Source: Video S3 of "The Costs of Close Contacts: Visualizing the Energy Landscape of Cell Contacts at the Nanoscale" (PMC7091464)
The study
The authors put Jurkat T cells expressing rat CD48 (without its cytoplasmic region) onto a glass-supported lipid bilayer carrying an adhesion "spacer" protein that binds CD48 and sets the cell-bilayer gap. They track single quantum dots (QDots) of known size, attached to biotinylated bilayer lipids, to test how a contact affects where molecules go and how they move.

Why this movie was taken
It is example raw data for one spacer and QDot pair. Both panels are greyscale TIRF views. Left: the long spacer rCD2rCD45, labelled with Alexa Fluor 647, given as an average over 500 frames; brighter means more spacer, and spacer build-up marks the contact. Right: raw time-lapse of QDot525 (about 14 nm wide; predicted gap about 29 or 34 nm, depending on the passage). The caption mentions a green mask for the approximate cell position; it is not evident in the two frames checked. The printed clock runs from 0 to 29940 ms; exposure 30 ms. Scale bar 10 µm.

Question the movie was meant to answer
How do small bilayer-anchored QDots move and distribute inside and outside the contact?

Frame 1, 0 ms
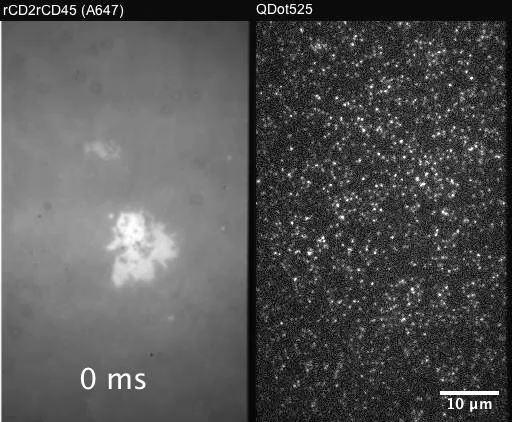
A Jurkat T cell is holding on to an artificial membrane through one kind of bond: its rat CD48 binds the CD2 end of rCD2rCD45, a long spacer carried by the bilayer. Such ligands diffuse in the bilayer and build up where CD48 binds them, so their accumulation marks adhesion [PMC7820804], and their length sets the gap. Because this CD48 lacks a cytoplasmic region, the contact mainly tests physical spacing. The lipid-anchored QDots, about 14 nm wide, should fit beneath a membrane predicted to sit 29 or 34 nm away; the experiment asks whether they enter freely and whether crowding slows them.

The contact is already established: spacer is concentrated in a patch 12 to 13 µm across, with a ragged, spiky margin and dim holes where the cell membrane is probably bound less densely. A smaller, fainter patch nearby may be a weaker or second contact. Since the spacer view averages 500 frames, it cannot report contact growth. QDots lie inside the contact, so it is not closed to them, but they are only about half as dense there as around it (roughly 0.17 against 0.35 dots per µm²). That hints at partial exclusion, although chance unevenness matters in a single frame, which also cannot show mobility.

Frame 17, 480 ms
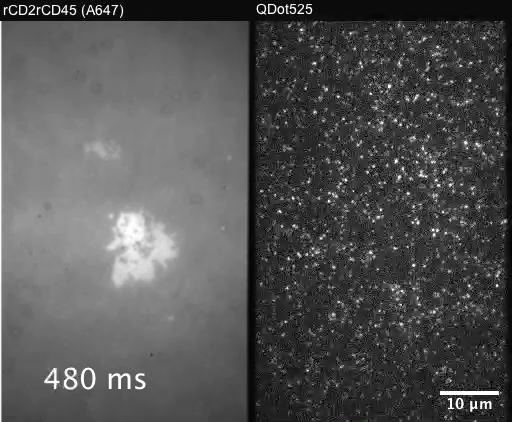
The lipid-anchored QDots are mobile. Within half a second most have left their starting positions, and the free ones outside the contact diffuse at about 0.6 µm²/s, enough to wander about 1 µm in 480 ms and swap places with neighbours. Individual dye-labelled lipids often move faster, around 2 to 3 µm²/s in one supported bilayer [PMC4704007]; a QDot gripping several biotinylated lipids would probably be slowed. About one bright dot in ten does not move at all, beyond what chance matching would give, so a small share is stuck, perhaps at bilayer defects. The loose clusters that seem to persist nearby contain such stuck dots as well as moving ones.

Dots still appear within the spacer-rich contact, so the gap is open to them, but their density there stays at about two-thirds of that around it. Spacer crowding or locally tighter membrane could limit entry. None of the dots is clearly followed across the edge in this interval, and too few tracks lie inside to judge their speed.

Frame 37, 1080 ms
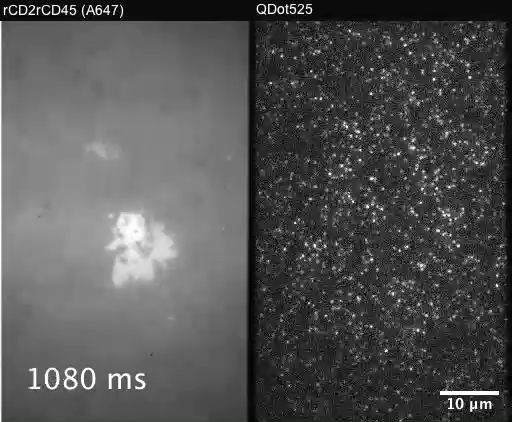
The QDots keep exchanging places by ordinary Brownian diffusion, while their coarse arrangement holds. Free dots outside the contact wander about 1 µm in these 600 ms, and no collective drift toward or away from the contact is apparent. Loose groups a few micrometres across remain in roughly the same places, including one just outside the contact margin. That needs little trapping, since a random crowd 5 µm wide takes several seconds to disperse at this speed. Stuck dots help as well: several in the group beside the contact stay at fixed positions while others pass between them.

Dots continue to appear within the contact area, so access still looks plausible, but their density there remains about two-thirds of that outside, lowest in the lower lobe. Dots are detected equally well inside and outside, so the deficit is real rather than an effect of cell background. Whether dots slow inside cannot yet be judged from the few tracks there.

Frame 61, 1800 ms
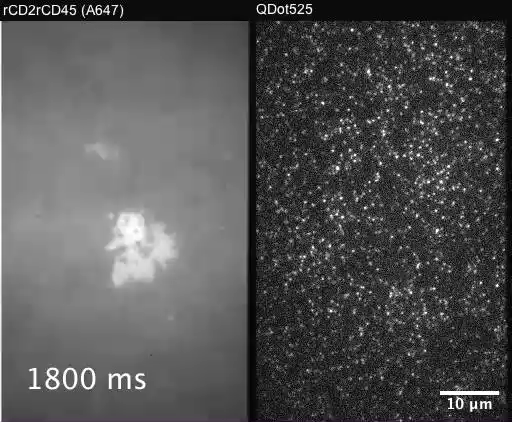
The QDots keep diffusing in the lipid bilayer, and one loose crowd beside the contact is now breaking up. That group, still recognizable at about 1.3 s, thins after roughly 1.5 s and is only a diffuse scatter by 1.8 s, while most individual dots change places. Such loss fits a chance crowd spreading by Brownian motion: across the field, an excess of dots about 2 µm wide typically loses two-thirds of its contrast in half a second. Blinking could also thin the group. A broader dense zone farther from the contact persists, which slow spreading over many micrometres or uneven illumination could explain.

The area matching the spacer-rich contact stays sparser than the bilayer on every side of it, at about two-thirds of the surrounding density. A smooth falloff in illumination cannot make a local dip of this kind, so partial exclusion gains weight: packed spacer taking up room, or a locally narrower gap, might reduce entry even for 14 nm dots. The dots still present argue against a complete block. Slowing inside remains unresolved, with too few tracks there.

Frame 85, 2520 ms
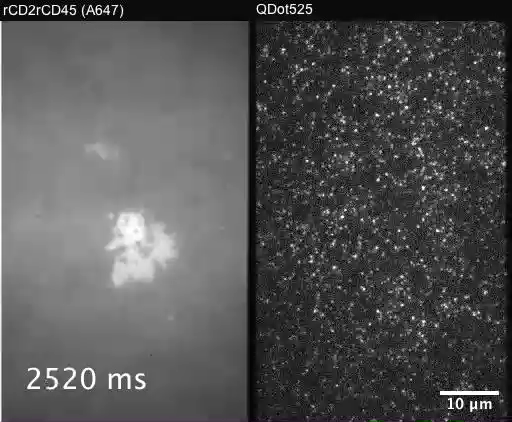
The QDots go on mixing by lipid diffusion, and a second crowd is now loosening. The dense group a few micrometres beyond the contact's edge, still recognizable at about 2.3 s, is much looser by 2.5 s. Fixed illumination or a large bilayer defect should have held it in place, so both explanations lose weight for this group; random spreading, with some blinking, fits better.

The area matching the spacer-rich contact behaves differently: it keeps about two-thirds of the surrounding dot density while individual dots around it turn over. That fits partial exclusion, perhaps because packed spacer and CD48 leave less room or the gap is locally narrower. An uneven starting distribution is still conceivable, since at about 0.5 µm²/s a region this size would take some 20 s to fill. Dots remain inside, so entry is not blocked. Some of them hardly move: one in the lower lobe and one at the margin have sat at the same spots since the first second, so part of the population under the cell is held in place.

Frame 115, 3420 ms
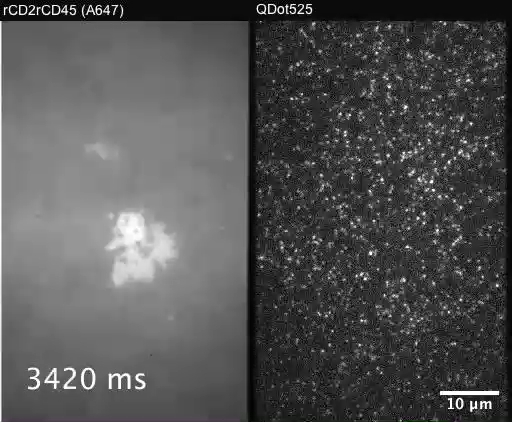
The QDots keep redistributing in the fluid bilayer, and crowds now appear as well as dissolve. By 3.2 to 3.4 s a loose group stands out a few micrometres beyond the contact margin, where the dots were arranged differently at 2.5 s. Independently diffusing dots should produce such passing clusters without attracting one another. At about 0.5 µm²/s, a dot wanders about 1.3 µm in 900 ms, enough to rearrange a small group but not to flatten a dense zone 10 to 20 µm wide. The persistent richness on one side of the contact therefore says little about trapping.

Dots do reach the contact: one can probably be followed step by step from outside the margin to inside it between 2.8 and 3.4 s, and another leaves at about the same time, though in such a crowd any single link could be mistaken. Entry is nevertheless partial. The density inside stays near three-quarters of that outside in this interval, and when the first 3.6 s are averaged the dim area follows the outline of the spacer patch. That match also shows that the two panels are aligned.

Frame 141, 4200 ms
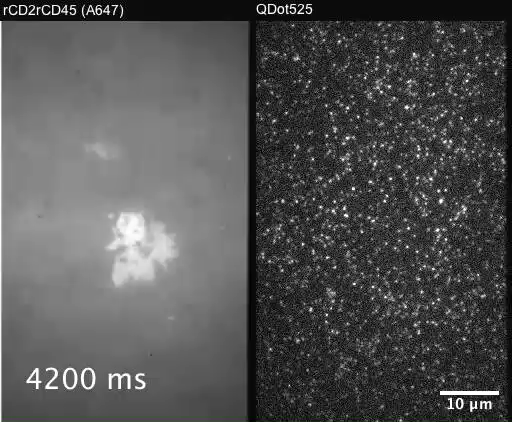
The QDots keep mixing through the fluid bilayer, and the loose group seen just beyond the contact margin at 3.4 s has dissolved into the general scatter by 4.2 s, as expected of a chance crowd. At about 0.5 µm²/s, a dot wanders about 1.3 µm in this time, enough to undo such a group without any change in binding.

The contact holds bright and faint dots in the current frame, with no empty footprint, and their density there rises to about three-quarters of that around it. Across the interval it averages about two-thirds. Dots looked scarce inside at about 3.7 to 3.8 s, so the number swings as they come and go, but it stays below the level outside. The deficit is about as large when only the frames that keep fine detail are counted, so image loss does not explain it. Packed spacer could take up the room. The tracks inside give an apparent diffusion of about 0.3 µm²/s against 0.5 µm²/s outside, a first sign of slowing, though only a few dots contribute.

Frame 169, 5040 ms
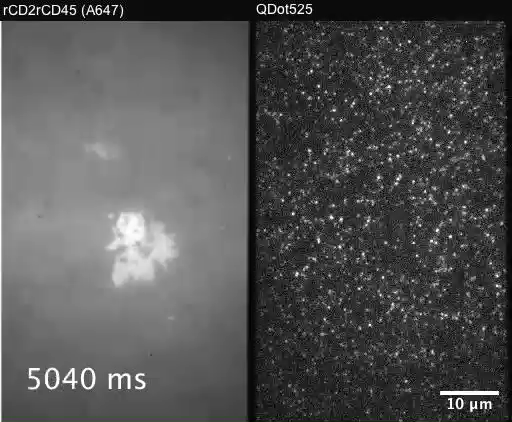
The QDots keep diffusing through the bilayer, and a tight group about 5 µm outside the contact shows how briefly they can stay together. Around 4.2 s several dots lie in a short streak. They remain close and draw into a brighter knot by about 4.4 s, then no longer stand out by 4.6 s. At about 0.5 µm²/s, a dot wanders about 0.7 µm in 240 ms, so free dots could linger nearby and then part. Temporary sticking or a small aggregate that drifted or blinked off could look the same, but a lasting trap at that spot is unlikely.

Within the contact, dots are visible at about 4.8 s and look sparser again by 5.0 s, when their density falls to about two-thirds of that outside. They also move less there. Dots beneath the cell give an apparent diffusion of only about 0.16 µm²/s over this interval, against 0.46 µm²/s outside. A dense stand of bound spacer could act as obstacles, so that dots which get in take detours between the posts; drag against the nearby cell membrane is another possibility.

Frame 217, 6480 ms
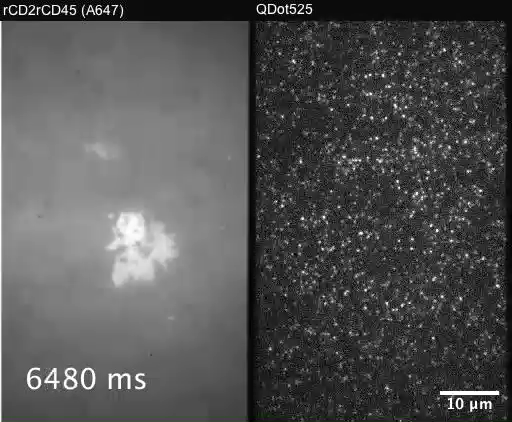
The QDots keep exchanging places in the fluid bilayer, but two loose groups outside the contact now last longer than most earlier ones. One lies about 4 µm beyond its margin and the other about 8 µm away, near the faint second spacer patch. Both remain recognizable from about 5.0 to 6.5 s, although the dots within them rearrange and change in brightness. At about 0.5 µm²/s, a free dot would wander about 1.7 µm in that time, comparable to the groups' size. Each group also contains two to three times as many near-stationary dots as the average patch of bilayer, and these hold its place while free dots pass through. One group overlaps the faint patch, but the other has no such patch, so stuck dots explain both better than a small second contact does.

In the main contact, dots are present at 6.0 s at somewhat over half the surrounding density. Those that can be followed inside move slowly again, at about 0.13 µm²/s against 0.5 µm²/s outside. Access and slowing therefore go together under this cell.

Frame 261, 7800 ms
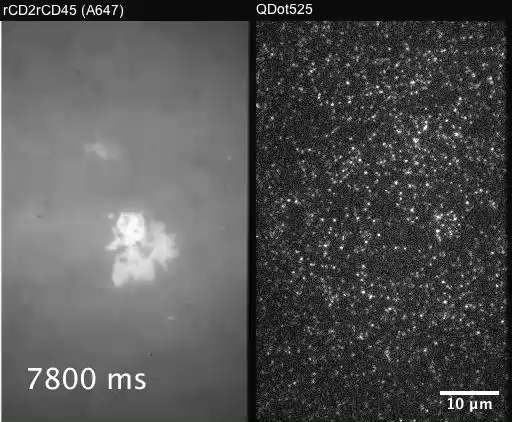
The QDots keep reshuffling in the fluid bilayer, and the two long-lasting groups outside the contact have now loosened. Both are recognizable at about 6.7 s but blend into the scatter by roughly 7.0 to 7.1 s. Dots remain loosely spread near the faint second spacer patch, so any hint that a small contact retained them there is weak; slow spreading of chance crowds around a few stuck dots suffices.

Meanwhile a new group, about 4 µm wide, forms roughly 2 to 3 µm beyond the main contact's margin. It stays near there from about 7.0 s to 7.8 s while most of its dots rearrange. A free dot wanders about 1.2 µm in that time, and several dots in the group do not move, so pile-up at the contact edge is not needed.

Within the contact the dots have thinned to a little over half the surrounding density, and its brightest lobe of spacer is the emptiest part, at about a quarter. The middle, where spacer is patchier, keeps about two-thirds. Dots thus avoid the densest spacer, as expected if bound spacer takes up the space.

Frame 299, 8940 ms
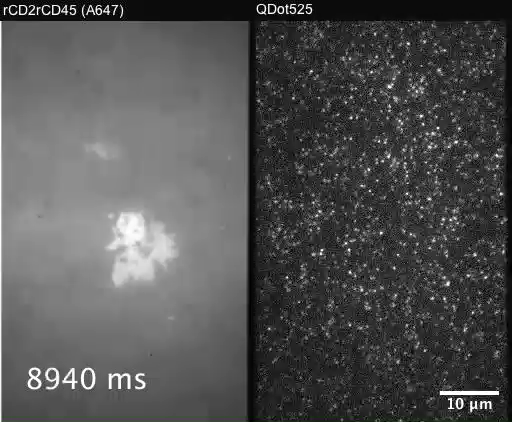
The QDots keep diffusing in the fluid bilayer, and the group just beyond the main contact's margin changes shape before it loosens. It is compact at about 8.0 s, stretches into an oblique streak by 8.4 s, and by 8.8 to 8.9 s is only a loose scatter with a few bright dots left near the same place. Two of those bright dots have kept their positions since about 7.0 s and are probably stuck, while the rest leave and are replaced. Chance crowding around a few stuck dots is enough; a steady pile-up at the contact edge should have held its shape better.

Some dots probably enter the contact here: three can be followed step by step across the margin between about 7.3 and 8.9 s, though neighbours are close enough that a link could be mistaken. Entry is still limited. The density inside averages a little over half of that outside, with about a quarter in the lower lobe, about half in the spacer-rich upper lobe and the most dots in the patchier middle.

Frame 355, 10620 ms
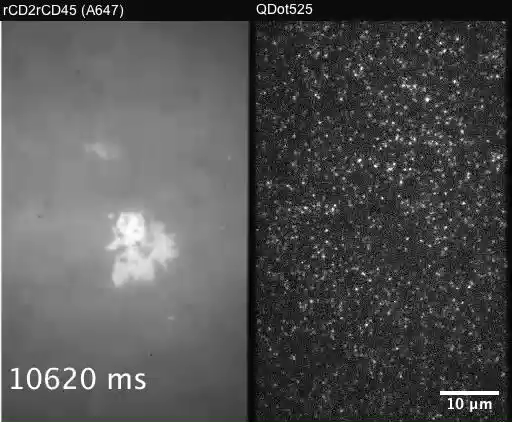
The QDots keep diffusing in the bilayer while the broad pattern holds: over this 1.7 s a free dot wanders about 1.8 µm at 0.5 µm²/s, so most have swapped neighbours. The rich zone 10 to 20 µm wide beyond the contact persists, but this is too short a test, since diffusion would need tens of seconds or more to flatten it. Dots toward the far lower end also look fainter, not just fewer, so uneven illumination probably contributes.

Faint dots still gather a few micrometres outside the contact's margin at about 9.8 and 10.3 s, so the group seen there earlier has lasted longer than I thought. Two bright dots in it have stayed in place for some three seconds and anchor it, while others come and go around them.

The contact is again a dim footprint among the dots at 10.6 s, with under half the surrounding density; over the interval it averages a little over half, and its lower lobe is nearly empty. Since this deficit has lasted 10 s while dots on all sides exchanged places, it is more likely to be partial exclusion than a leftover gap.

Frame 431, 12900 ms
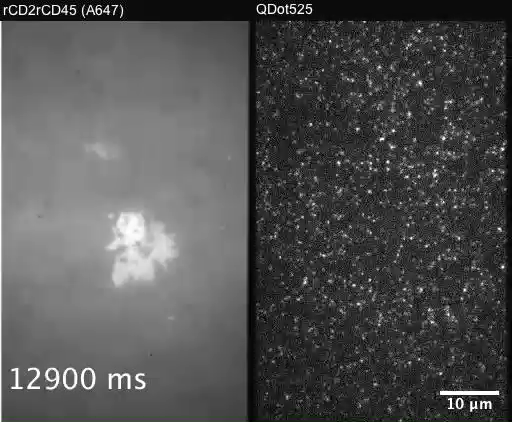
The QDots keep diffusing through the fluid bilayer, and short-lived groups come and go outside the contact without a common drift. One gathers right at the contact's upper margin at about 11.0 s and has loosened by 11.4 s. Another forms a short bright streak roughly 12 µm away at 12.5 s; by 12.9 s only a looser scatter remains nearby. At about 0.5 µm²/s, a dot wanders about 0.9 µm in 420 ms, enough to undo such small groups. Chance encounters therefore suffice, though blinking or brief sticking could contribute. The broad rich zone persists.

The contact stands out as a sparse footprint from 10.9 to 11.4 s, most clearly in its spacer-rich upper and lower lobes. A few bright dots lie inside at 11.4 s, and the patchier middle keeps more than the lobes. Over the interval the density inside is a little over half of that outside, and dots beneath the cell diffuse at about 0.3 µm²/s against 0.55 µm²/s outside. The dots are therefore admitted, but in smaller numbers and with slower movement.

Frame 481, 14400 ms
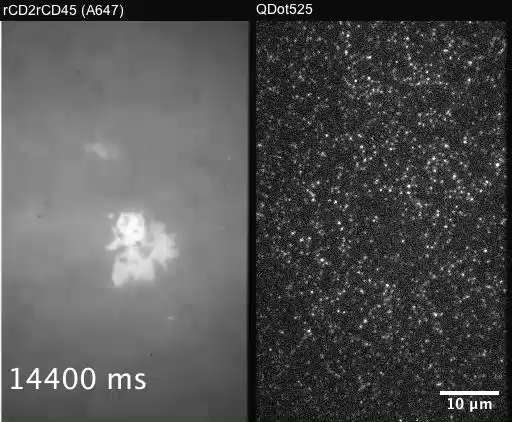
The QDots keep diffusing through the fluid bilayer, and partial exclusion from the contact becomes clearer. At 14.4 s the contact holds few dots, at about 40 percent of the density around it, although fine detail is kept and dots are plentiful on every side; over the interval it averages a little under 60 percent. Chance unevenness at the start should by now be well on the way to filling in, since at about 0.5 µm²/s dots need roughly 20 s to diffuse across a region 6 µm in radius. Packed spacer-CD48 pairs taking up room, or local narrowing of the gap, could sustain the deficit. The spacer-rich upper lobe is the emptiest part, which fits crowding. The dots that remain argue against complete exclusion, and one in the middle of the contact has hardly moved for about two seconds.

Outside, a slanting row of dots roughly 15 µm away shows from about 13.1 to 13.7 s and is lost by 13.9 s, consistent with chance alignment.

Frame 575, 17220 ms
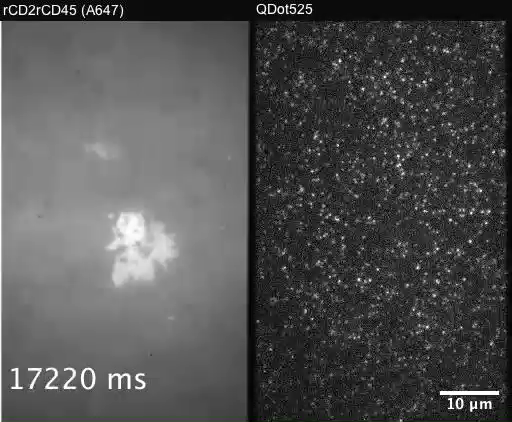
The QDots keep diffusing through the fluid bilayer, and the contact still admits some of them without catching up with the bilayer around it. Bright dots lie within it at about 15.4 and 15.8 s, and one probably crosses the margin outward between 15.8 and 16.3 s. At 17.2 s it is sparse again, at just over a third of the surrounding density. Random exchange alone should make the count vary: an area expected to hold nearly thirty dots at the outside density should swing by about five. Free dots in the contact instead average about fifteen through this interval, so chance does not explain the deficit. Partial exclusion does; a complete block does not fit.

Outside, a bright knot about 7 µm beyond the contact's lower margin at 15.8 s no longer stands out by 16.3 s, when a free dot would wander about 1 µm at 0.5 µm²/s. Chance crowding suffices, though blinking could contribute. Dots that can be followed inside diffuse at about 0.3 µm²/s, against 0.5 µm²/s outside.

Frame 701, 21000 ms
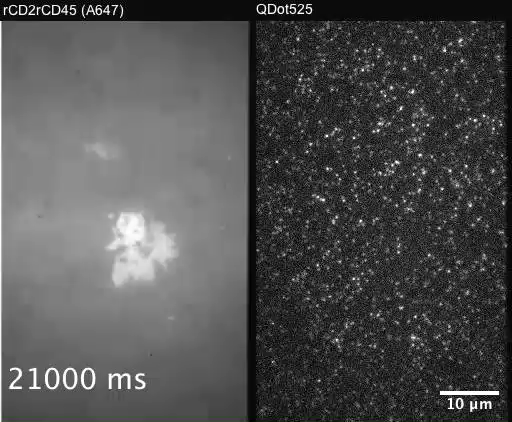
The QDots keep diffusing through the fluid bilayer, with no common drift, and the contact stays open to them but under-filled. Bright dots lie there at about 17.9 and 18.5 s, and the number swings from view to view, yet the density over the interval is only about half of that outside. Dots inside gather in the middle, where spacer is patchier, at about two-thirds of the outside density; the upper and lower lobes keep about a third. Several of the bright ones are nearly fixed: two in the middle and one in the lower lobe hold their positions for seconds, so part of what recurs inside is the same stuck dots rather than fresh arrivals.

A small group stands out roughly 8 µm beyond the contact's upper margin at 19.1 s and is gone by 19.3 s. Another, a slanting row, lies within about 2 µm of that place at 21.0 s. Recurrence in a dot-rich zone may be chance.

That rich zone still outlasts 21 s. At about 0.5 µm²/s, a crowd 10 to 20 µm wide would need roughly 50 to 200 s to flatten, so its survival says little; uneven illumination may add to it.

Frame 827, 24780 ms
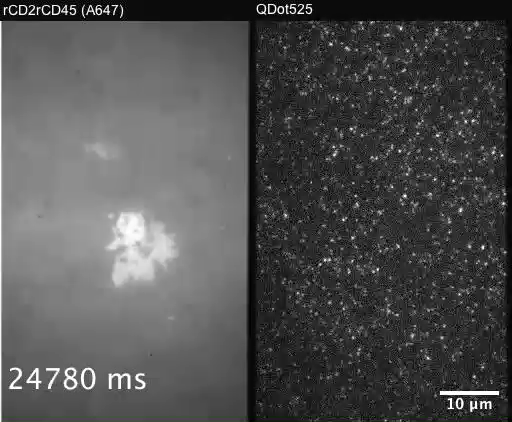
The QDots keep diffusing in the fluid bilayer, and the slanting row seen above the contact at 21.0 s proves short-lived. It is a tighter group near the same place at 21.6 s and no longer stands out by 22.3 s, when a free dot would wander about 1.6 µm at 0.5 µm²/s. Chance crowding suffices.

A bright knot roughly 25 µm from the contact behaves differently. It is bright at 22.3 s, dimmer at about 22.9 s and bright again at 23.5 s, and a bright spot can be found within about 1 µm of the same place throughout. A slow or stuck aggregate whose brightness fluctuates does this more easily than free dots.

Bright dots recur at the same points in the contact's lower part and near one side from about 22.9 s to 24.8 s. The most persistent have been there for several seconds, so they are held in place rather than replaced by new dots. Similar stuck dots lie outside the contact, so the cell need not be what holds them. The density of free dots inside remains about half of that outside.

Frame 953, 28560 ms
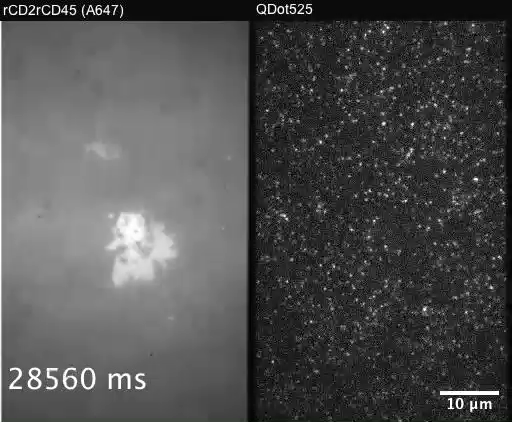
Most QDots keep diffusing through the fluid bilayer, but one bright dot, or a small aggregate, moves much more slowly. It lies about 3 µm beyond the contact's upper margin and jitters within roughly 1 µm of the same place from before 24.8 s until about 27.7 s, while its surroundings rearrange. At about 0.5 µm²/s, a free dot would wander over 2 µm in that time, and the spot can be found again every few hundred milliseconds, so chance replacement is unlikely. A QDot gripping several biotinylated lipids, or held at a bilayer defect, could do this. It is gone by 27.8 s, which fits release or blinking. Because it lies outside, slow dots need not signal contact crowding.

Within the contact, dots recur, including a bright one near its edge at 25.4 s that has been fixed there for several seconds. The spacer-rich upper and lower lobes keep about 40 percent of the outside density and the patchier middle about two-thirds. Partial exclusion has now lasted through nearly the whole recording.

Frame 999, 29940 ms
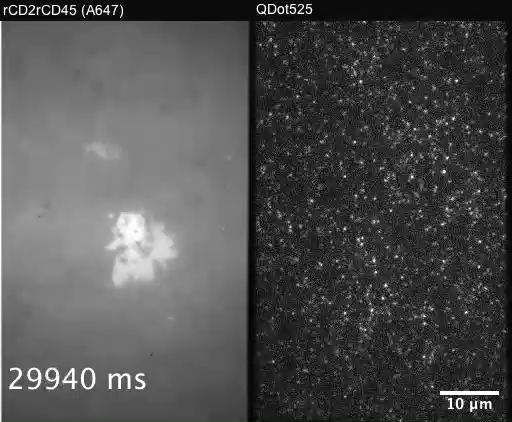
The QDots are still diffusing and exchanging places as the recording ends, and some still occupy the contact. Dots lie within it at 28.8 s, and several bright ones at its side and in its lower part at 29.3 s and again near one side at 29.9 s; at least two of these are stuck dots seen there for many seconds. A gap predicted at about twice the dot diameter should admit them, yet their density inside is still only about half of that outside, with the fewest in the lower lobe.

Outside, a bright knot about 4 µm below the contact at 28.6 s is lost by 29.0 s. A loose group roughly 3 to 5 µm to one side tightens at 29.0 s, then spreads and rearranges but stays near there to the end. A few stationary dots within it help it keep its place.

Across 30 s, the density inside fell short of that outside in all but about one of the 500 frames measured, and dots beneath the cell diffused at roughly half the outside speed or less. The movie therefore supports restricted entry and slowed movement, with a few probable crossings of the margin.

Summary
A Jurkat T cell adheres to a fluid bilayer as its truncated CD48 binds the CD2 end of rCD2rCD45, which becomes trapped and concentrated at the contact. The contact, 12 to 13 µm across, is already ragged and holed at 0 ms; its 500-frame average cannot show growth or turnover. QDots anchored to bilayer lipids rearrange throughout the recording. Outside the contact, free dots diffuse at about 0.5 to 0.6 µm²/s with no common drift, and roughly one dot in twenty stays fixed for seconds. Crowds form and disperse outside the contact: one beyond its margin appears at about 7.0 s, is compact at 7.8 s and loosens by 8.9 s. Chance meetings, anchored by a few stuck dots, explain most of these. The contact is never empty of dots, but it holds fewer than its surroundings from the first frame to the last, and those inside move more slowly. A broad dot-rich zone outside lasts the whole 30 s, too short a time for diffusion to flatten it; uneven illumination probably adds to it.

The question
The movie answers it in part. Small QDots enter the contact area but are under-represented there. With stuck dots excluded, their density inside is about 58 percent of that around it over 30 s, falling from about two-thirds or more in the first five seconds to just over half later. The depleted area reproduces the spacer outline, so the panels are aligned to within about 1 µm and uneven light is not the cause. Dots inside also move more slowly: free ones diffuse at about 0.2 to 0.3 µm²/s, roughly a third to a half of the outside value, and a larger share barely moves. A few dots, four inward and two outward, can probably be followed across the margin, though at 60 ms steps and this density single links are uncertain. A 14 nm dot should fit a 29 or 34 nm gap, so height alone would not predict this. Crowding by bound spacer is the likelier cause; local narrowing of the gap remains possible. In the study's companion movie, larger QDot605 dots with the same spacer reach only about a tenth to a fifth of the outside density, so exclusion depends on size. One cell cannot give the typical strength of either effect.

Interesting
The contact's spacer is uneven, and the dots mirror it. Where spacer is dimmest inside the contact, dot density is about two-thirds of that outside; where it is brightest, about a third. In related Jurkat contacts, bound CD2 reaches 600 to 700 molecules per µm² [PMC8633712], or about 40 nm between neighbours, close enough to hinder a 14 nm dot. I am confident of the pattern, less so of the cause, because tighter membrane could accompany denser spacer. Varying spacer density at constant length, with membrane-height imaging, would separate the two.

A bright spot about 3 µm outside the contact stays within about 1 µm from 24.1 to 27.7 s and then vanishes, and some other dots, inside and outside, stay fixed much longer. A QDot gripping several biotinylated lipids, or caught on a bilayer defect, could behave this way. Tracking at lower biotin-lipid density and on cell-free bilayers would separate these causes.

A fainter spacer patch lies about 10 µm from the main contact. T cells can form several contact foci [PMC7820804], so it could be another part of this cell, but a second cell or membrane left behind is also possible. Dots are slightly fewer there, though not beyond the field's own unevenness. A membrane dye with transmitted light would identify it, and an unaveraged spacer series would show whether it grows or fades.

